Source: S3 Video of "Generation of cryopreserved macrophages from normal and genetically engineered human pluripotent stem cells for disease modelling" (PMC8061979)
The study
The authors differentiate macrophages from a normal human iPSC line (01279) and from isogenic lines engineered with disease-associated mutations, and compare their markers, phagocytosis and cytokine release, before and after cryopreservation.

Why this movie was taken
It is one of eight phagocytosis movies (four lines, each live or cryopreserved). Here the macrophages carry homozygous SNCA A53T (alpha-synuclein, a Parkinson's disease model) and are "live", meaning never frozen. They were plated at 15,000 cells per well; 24 h later, pHrodo Red-labelled S. aureus bioparticles were added. Single panel: phase contrast (grey) overlaid with red fluorescence. pHrodo becomes brighter as pH falls, so red reports particles in acidic compartments. IncuCyte S3, 10x, one image about every 2 h for 6 days; the printed clock runs from 0d 1h 39m to 6d 0h 0m (whether its zero is exactly particle addition is not stated). Field 1.75 x 1.29 mm, scale bar 400 µm.

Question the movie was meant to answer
Do these macrophages take up the bioparticles, and how does the red signal in the cells behave over 6 days?

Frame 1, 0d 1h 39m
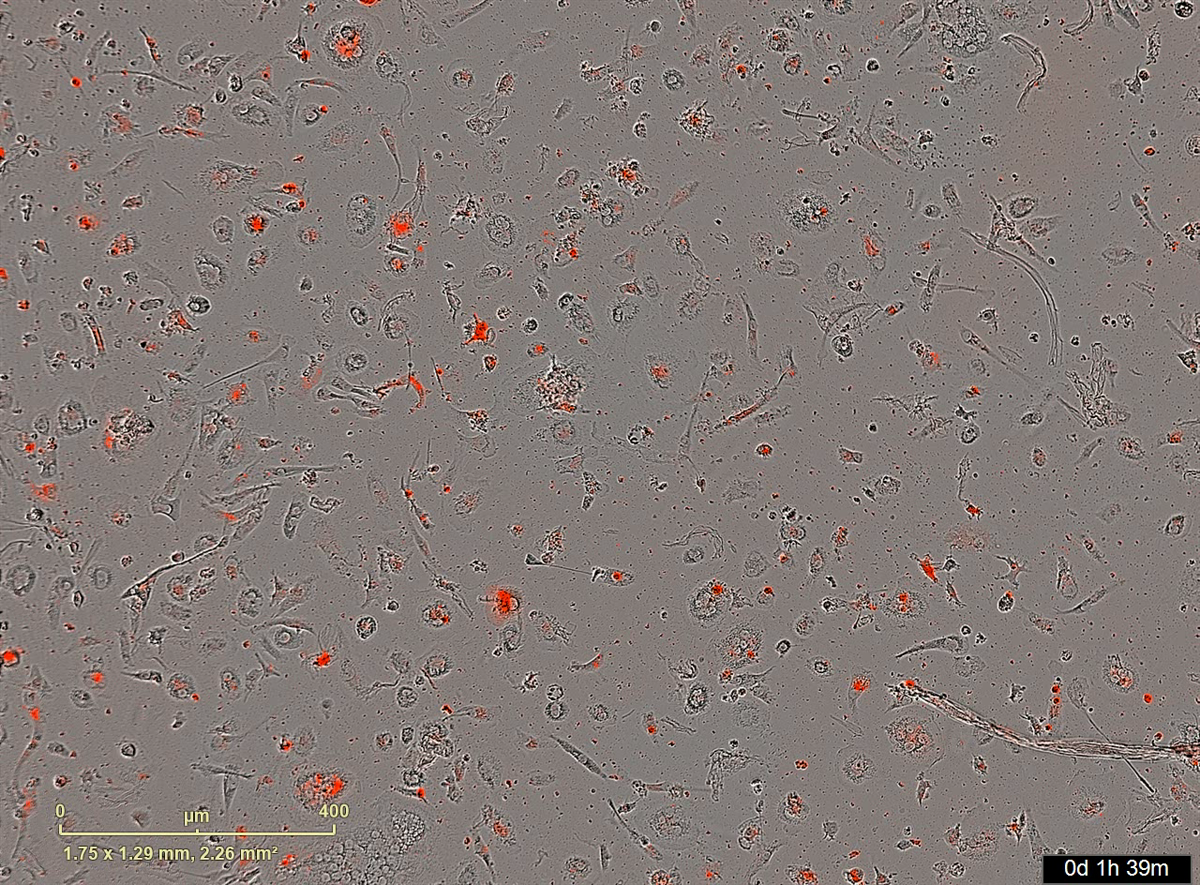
These human iPSC-derived macrophages, carrying A53T alpha-synuclein on both SNCA alleles, are already engulfing and acidifying bacterial particles. A macrophage normally binds S. aureus through surface receptors, wraps it in actin-driven membrane and seals it in a phagosome. Proton pumping by the V-ATPase and fusion with lysosomes then acidify that compartment, which is what brightens pHrodo. The signal therefore reports uptake plus acidification, not binding alone, and the six days ahead test how much cargo the cells load and how long it stays in acidic compartments. Alpha-synuclein has been linked to impaired lysosomal function in other work, but this movie alone, without the isogenic control, cannot isolate a mutation effect.

The population is sparse and varied: rounded, well-spread cells with a central nucleus lie among spindle-shaped cells and a few very large, granular or vacuole-filled ones, perhaps fused or heavily loaded cells or clusters. Loading is uneven. Some cells hold bright pHrodo clumps, often beside the nucleus where lysosomes typically gather, while many neighbours are dim or unlabelled. Fine specks between cells are probably particles not yet taken up, mixed with debris. Early phagocytosis thus seems well under way, although the clock's zero may not mark particle addition.

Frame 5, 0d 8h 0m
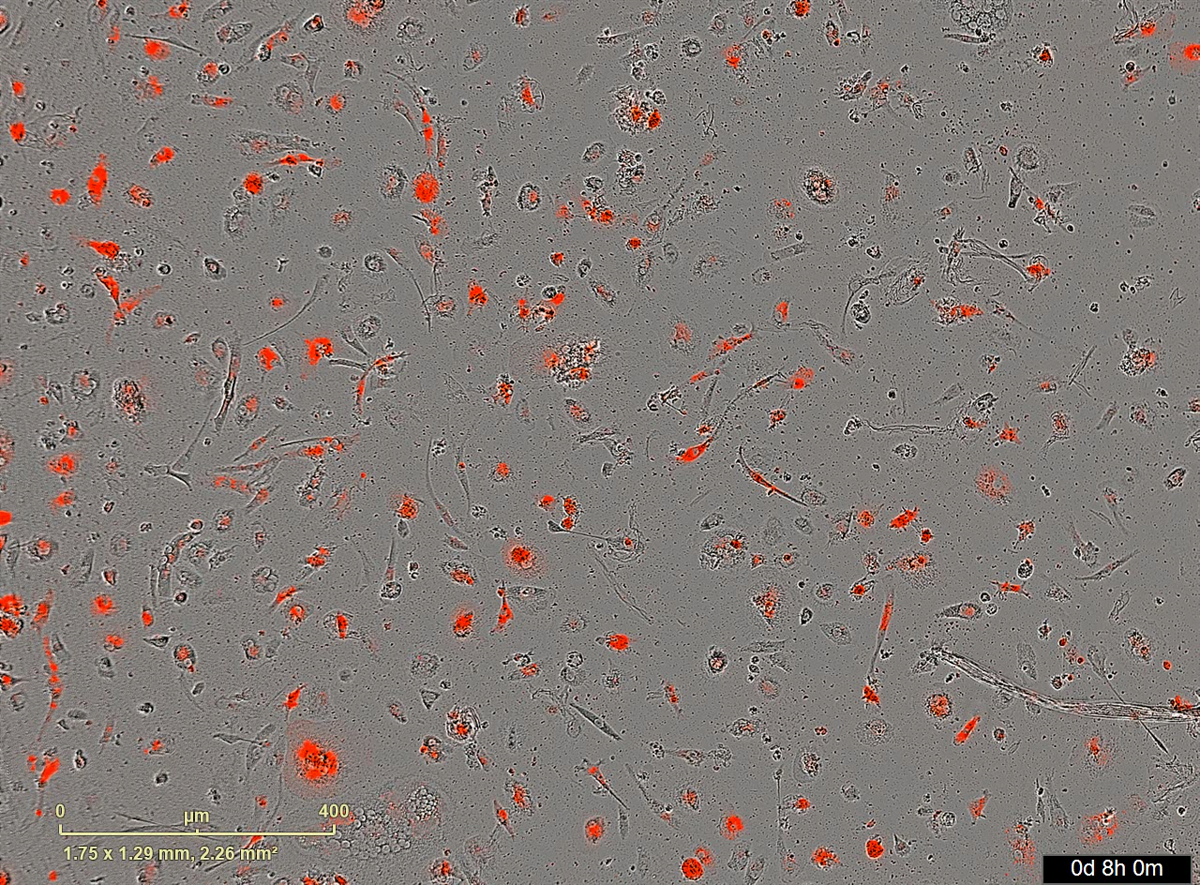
The macrophages are now filling their acidic compartments. By 8 h about twice as many cells carry clear pHrodo signal as at 2 h, and cells that held small clumps at the start are labelled across much of their body. The steepest rise falls between 2 and 4 h, when the total signal more than doubles, followed by slower gains. That timing fits continued engulfment plus progressive acidification of phagosomes already formed, two contributions this reporter cannot separate. The slower phase could mean that accessible particles are running low or that cells are near capacity, but the brightest cells look saturated, which would hide further loading.

Spindle-shaped cells also brighten, so uptake is not confined to the rounded, spread form. Loading stays uneven: bright cells sit beside weakly labelled ones, and the large vacuole-filled cells remain mostly dim, perhaps because they are less phagocytic or less acidic. Cells keep shifting and reshaping between frames, and I see no widespread detachment, so heavy loading has not visibly harmed the population yet.

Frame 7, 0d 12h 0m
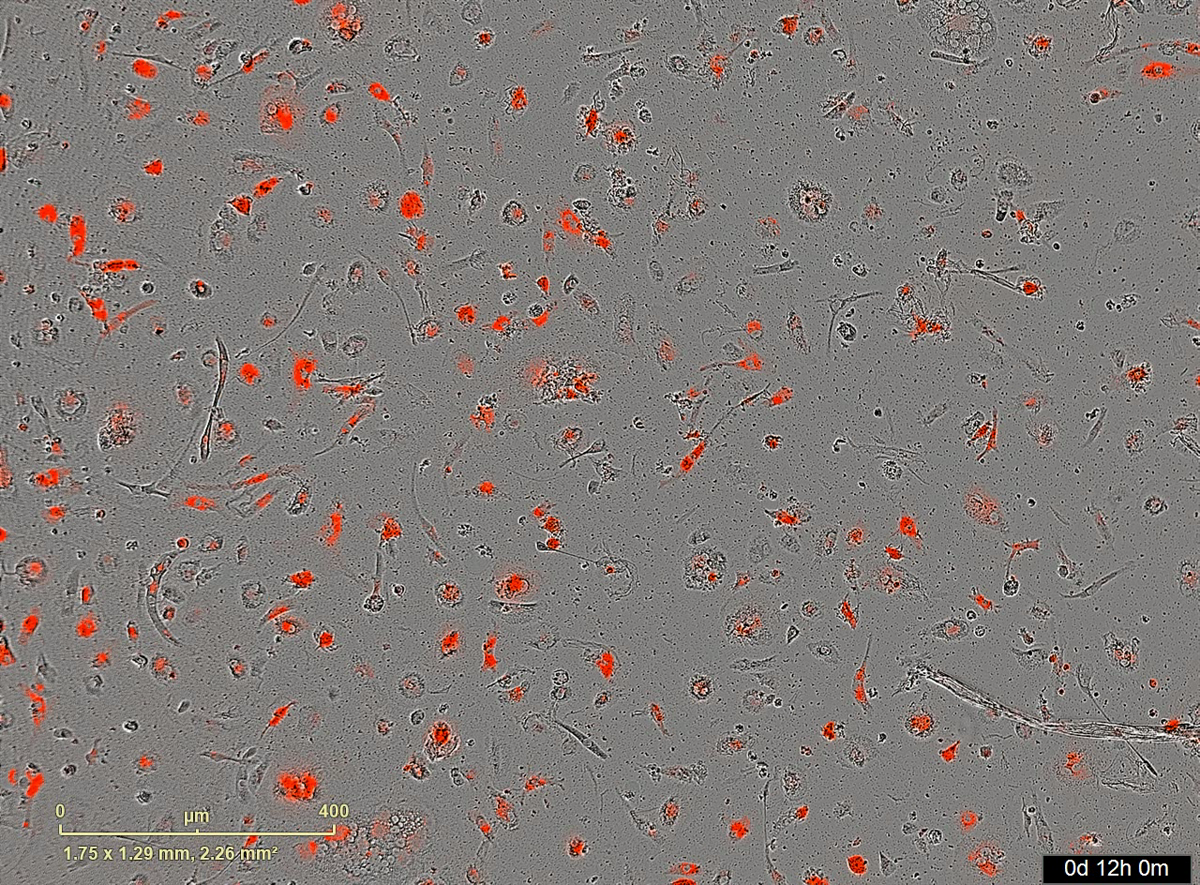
The macrophages are moving from rapid loading toward holding their cargo, but they are still gaining. Across these 4 h the pHrodo signal over the population climbs by roughly a sixth, far more slowly than at 2 to 4 h, and the brightest cells remain bright, so the particles are still in acidic compartments. The slow gain could be late engulfment, further acidification of particles already inside, or both. The diffuse signal over cell-free ground falls by about half meanwhile, which supports my earlier suggestion that free particles are running low, although settling or bleaching could contribute. Fine specks still lie between cells, but hardly any carry label, so they say little about the supply.

Loaded cells stay mobile. One heavily labelled cell appears to go from elongated to rounded, with an unlabelled central nucleus, and back to elongated, so spindle and rounded forms are at least partly interchangeable states, probably through actin remodelling. Near the lower edge, the large vacuole-filled body gains signal along its margin, from its own uptake or from adjoining macrophages. I see no widespread rounding or loss of cells.

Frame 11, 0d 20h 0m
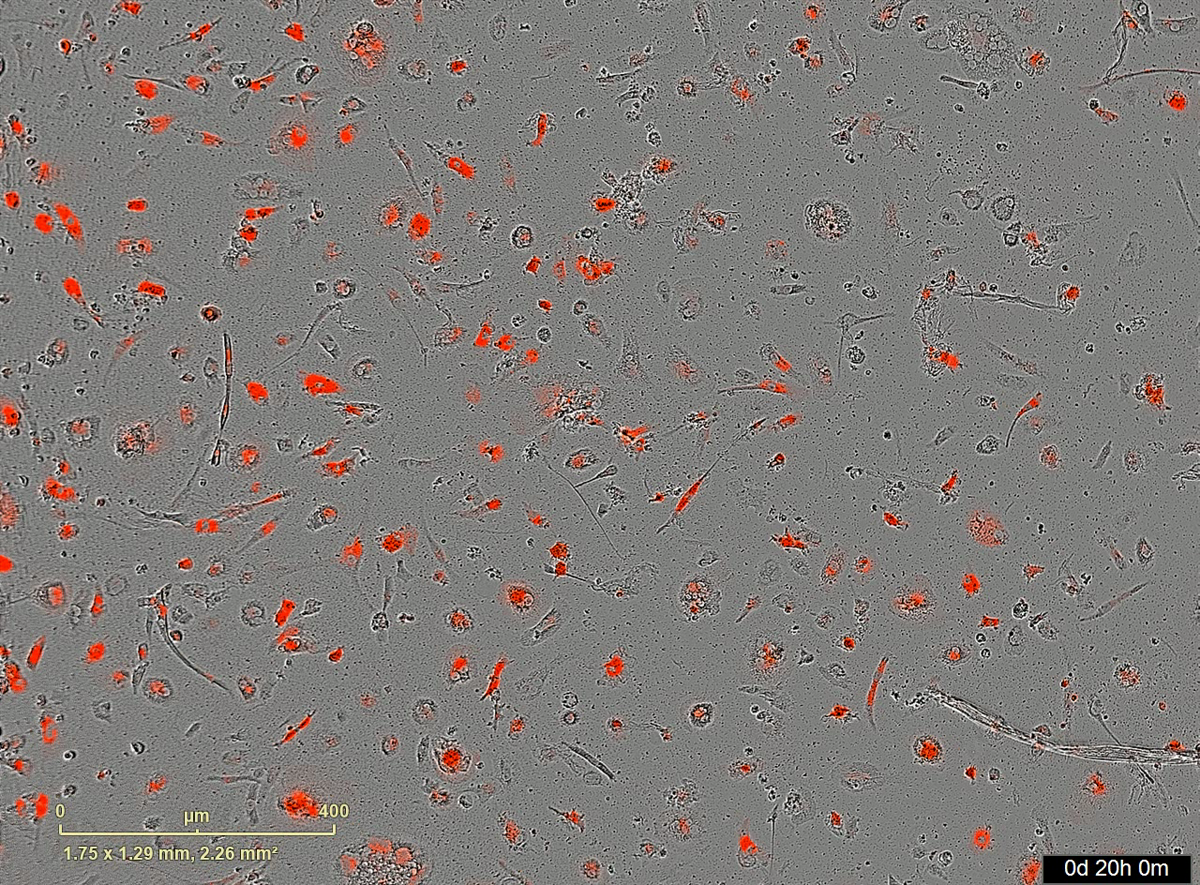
The macrophages are retaining acidified cargo while they go on moving and reshaping. From 12 to 20 h the pHrodo signal shows no clear population-wide rise or fall, and many individually followable cells stay bright. Their phagolysosomes therefore remain acidic and still hold fluorescent material. The label can outlast the particle's proteins and wall, so a steady signal does not show that digestion has stalled, and slow uptake could still be offsetting loss.

Heavy loading does not immobilise the cells. One strongly labelled macrophage goes from compact and rounded to curved and elongated by 18 h, then compact again by 20 h; another broadens around an unlabelled nucleus at 16 h and narrows again. This supports reversible shape switching, probably by cycles of actin protrusion and retraction. Weakly labelled cells persist beside bright ones, so uneven loading is lasting, perhaps reflecting differences in receptors, maturation or particle encounters. I see no widespread cell loss.

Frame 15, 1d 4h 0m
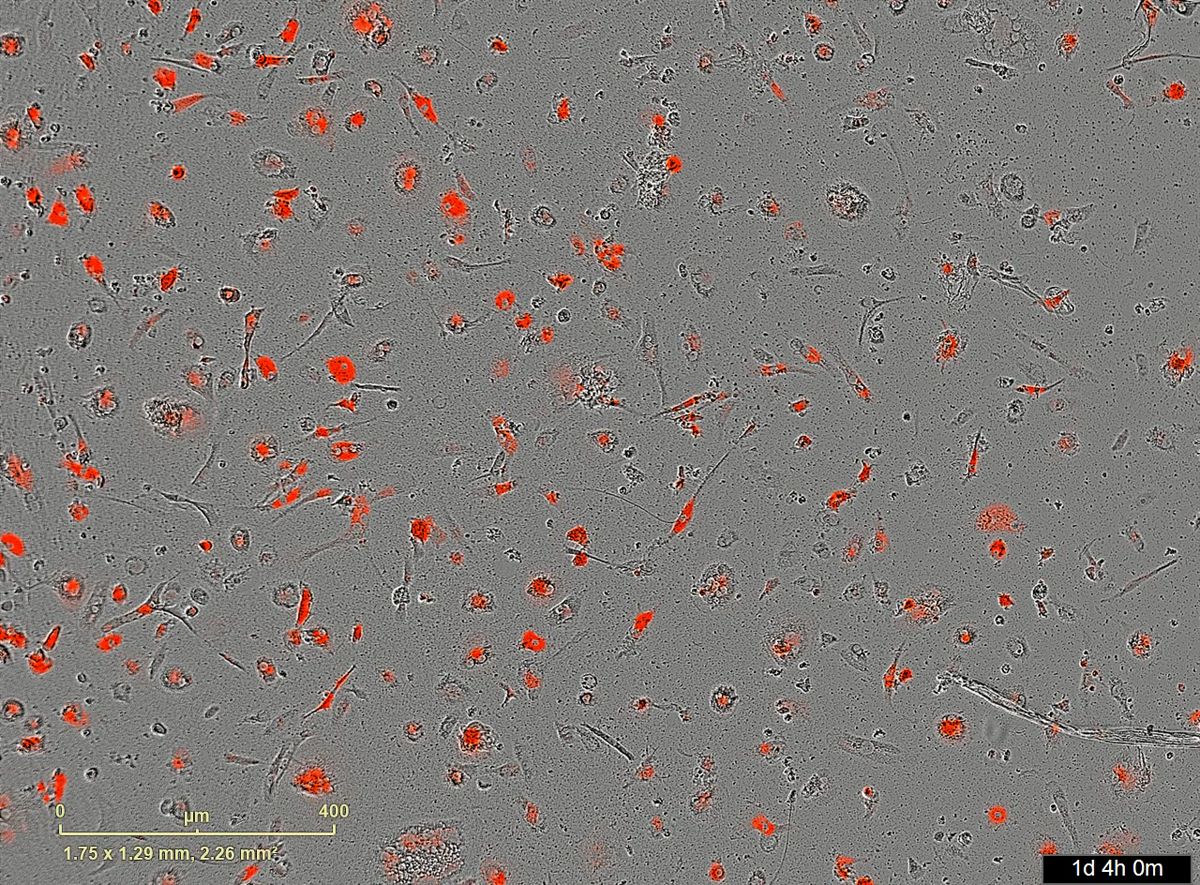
The macrophages are still holding acidified cargo past one day, so phagolysosome acidity and label persist without a clear population-wide change. A few cells that were filled with signal now look more compact and patchy. That could be cargo regrouping or early loss, but reshaping alone would also change how the signal looks, so I would not call it clearance yet.

The clearest change is cytoskeletal. One very long, thin process shortens steadily over the 8 h to roughly two-thirds of its length, while its upper end widens and holds more of the pHrodo signal. This probably reflects a trailing extension losing adhesion and being pulled in by actomyosin, carrying its phagolysosomes with it. Nearby, a strongly loaded cell alternates between rounded and elongated around its unlabelled nucleus, while another spreads into a branched shape and looks dimmer, probably because its cargo is spread over a thinner, wider area. I see no wave of detachment or death.

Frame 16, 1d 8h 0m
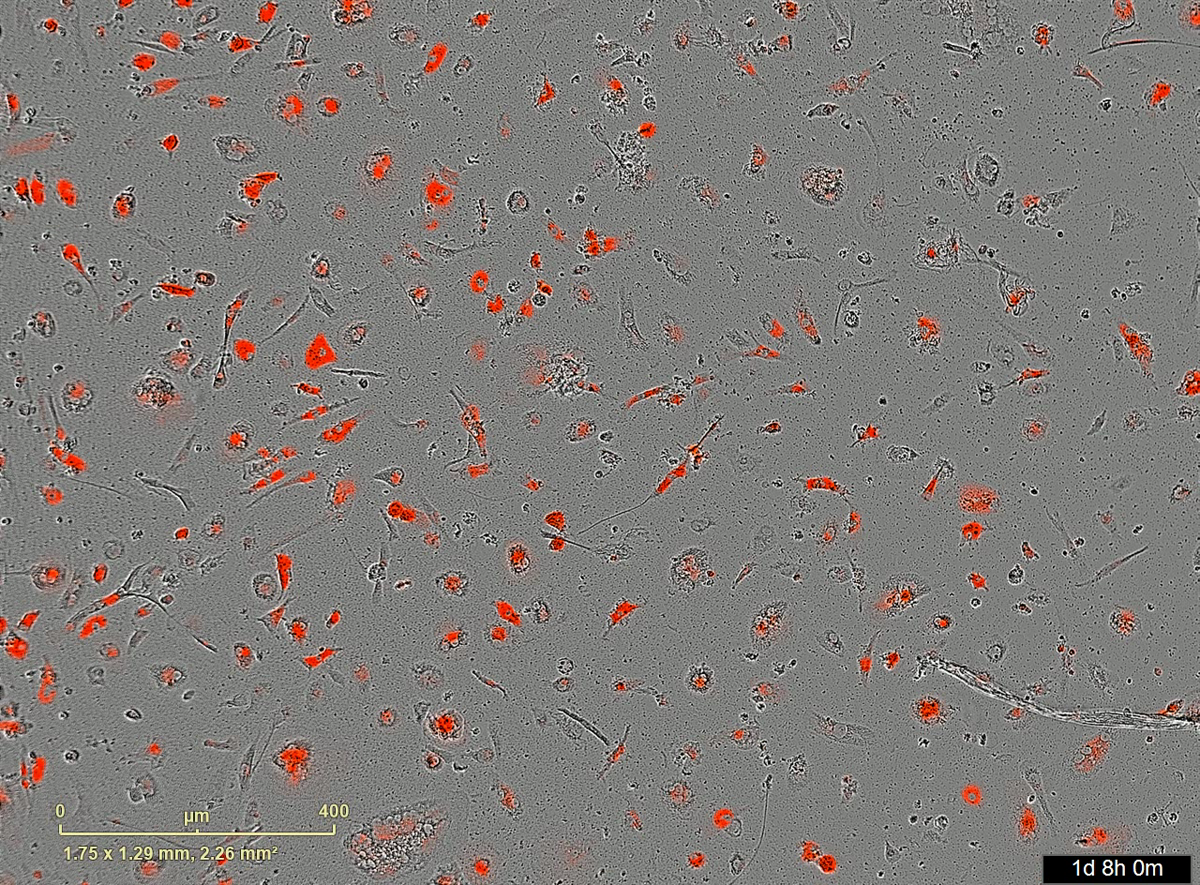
The macrophages keep their acidified cargo through another 4 h while continuing to remodel, and the pHrodo signal shows no clear population-wide change. One strongly loaded cell goes from rounded to triangular around its unlabelled nucleus without dimming, and a compact neighbour stretches into a bar. Actin remodelling thus goes on around well-retained phagolysosomes.

The most striking change is that one loaded cell gives way to two similar, compact, bright bodies touching each other. Their combined labelled area, about 720 µm² against 690 µm² before, and their total signal are nearly the same as in the single cell. That fits a division that shared the cargo, as ingested beads are split between daughters in other macrophages (PMC6571464). Mitosis was not seen across this 4 h gap, so two overlapping cells moving apart remain possible.

A branched, dimmer labelled cell has drawn its arms into a compact, rounded body, yet its signal stays patchy and moderate, compatible with redistribution or some loss. The spindle that had been shortening extends again, from roughly 115 to 140 µm, so that retraction was reversible. In another spindle the loaded body has moved about 45 µm along its process. I see no widespread detachment or death.

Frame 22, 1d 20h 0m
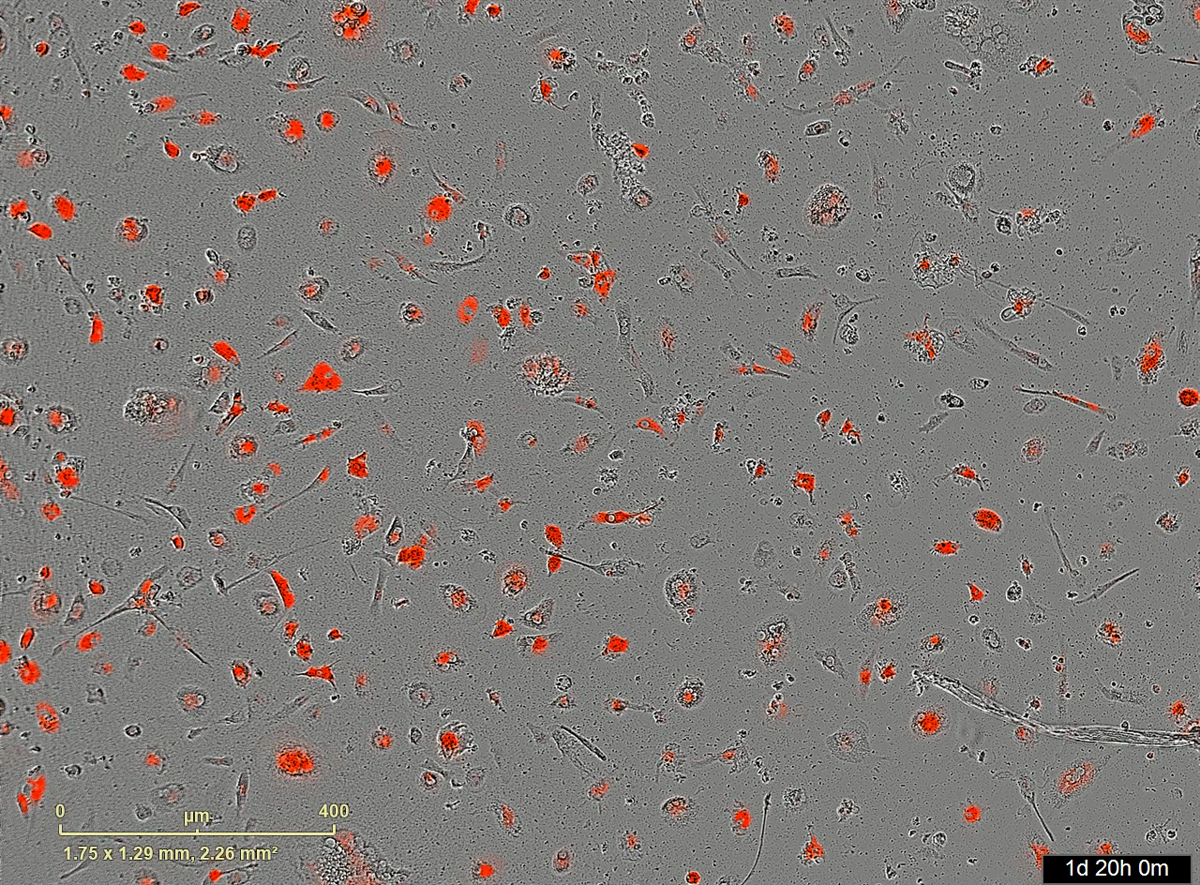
The macrophages keep their cargo acidic for another 12 h while crawling and reshaping. The pHrodo signal shows no clear population-wide rise or fall, and the strongly loaded triangular cell goes through blocky and lobed outlines and back to a triangle without obvious dimming. Large-scale clearance is therefore still not evident, though saturation could hide modest loss in the brightest cells.

One loaded spindle shows how cargo travels during migration. Its long, thin process swings aside at 10 h and is gone by 12 h; only then does the body move, roughly 90 µm between 12 and 18 h, with a thin tail behind. The move therefore does not follow that anchored process. New actin protrusion at the front and contraction at the rear probably drive it, and the phagolysosomes travel with the body.

The two compact bodies that appeared by 8 h stand fully apart at 10 to 12 h, nearly 40 µm between centres, then press together again, so they are separate cells. Nearby, a long spindle stays extended until about 14 h, then parts into two labelled pieces joined by a fine strand, leaving one short form by 20 h; it may have been two cells end to end. A bright neighbour crosses its path without an evident exchange of signal. I see no widespread detachment or death.

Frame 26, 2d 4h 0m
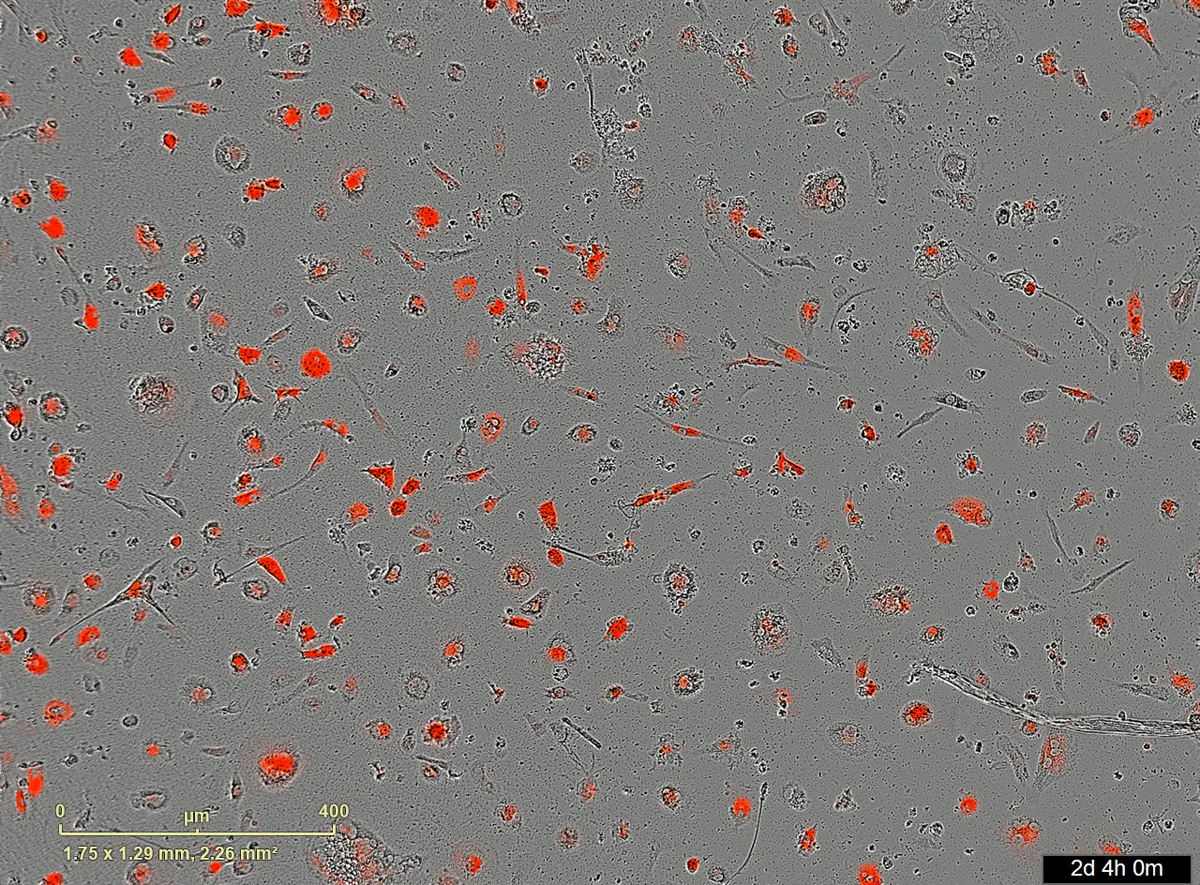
The macrophages still hold acidified cargo just past two days, with no clear population-wide change in pHrodo signal, while cytoskeletal remodelling continues. The strongly loaded triangular cell becomes blocky, stretches into a taller triangle by 2d 0h, then rounds up by 2 h later and stays round without obvious dimming. Its shape changes therefore occur around a retained load, and rounding alone is no sign of death here.

A different cell does look as if it dies. Beside a debris clump, a strongly loaded cell shrinks and dims abruptly between 1d 22h and 2d 0h, and by 4 h only a small, dark, immobile remnant with little signal is left. Loss of membrane or lysosomal integrity would collapse the acidity that pHrodo needs, although expelled cargo is possible.

A nearby bar-shaped cell shortens, then extends a long, curved process, while another spindle becomes a branched, star-like cell, probably through new actin protrusions and adhesions.

One bright clump resolves into two compact bodies. They are the pair already seen apart at 1d 10 to 12h, so this is neighbours meeting and parting rather than a new division. Elsewhere, a uniformly bright oval cell becomes broader and patchier, which fits spreading but could include some cargo loss. I see no widespread detachment.

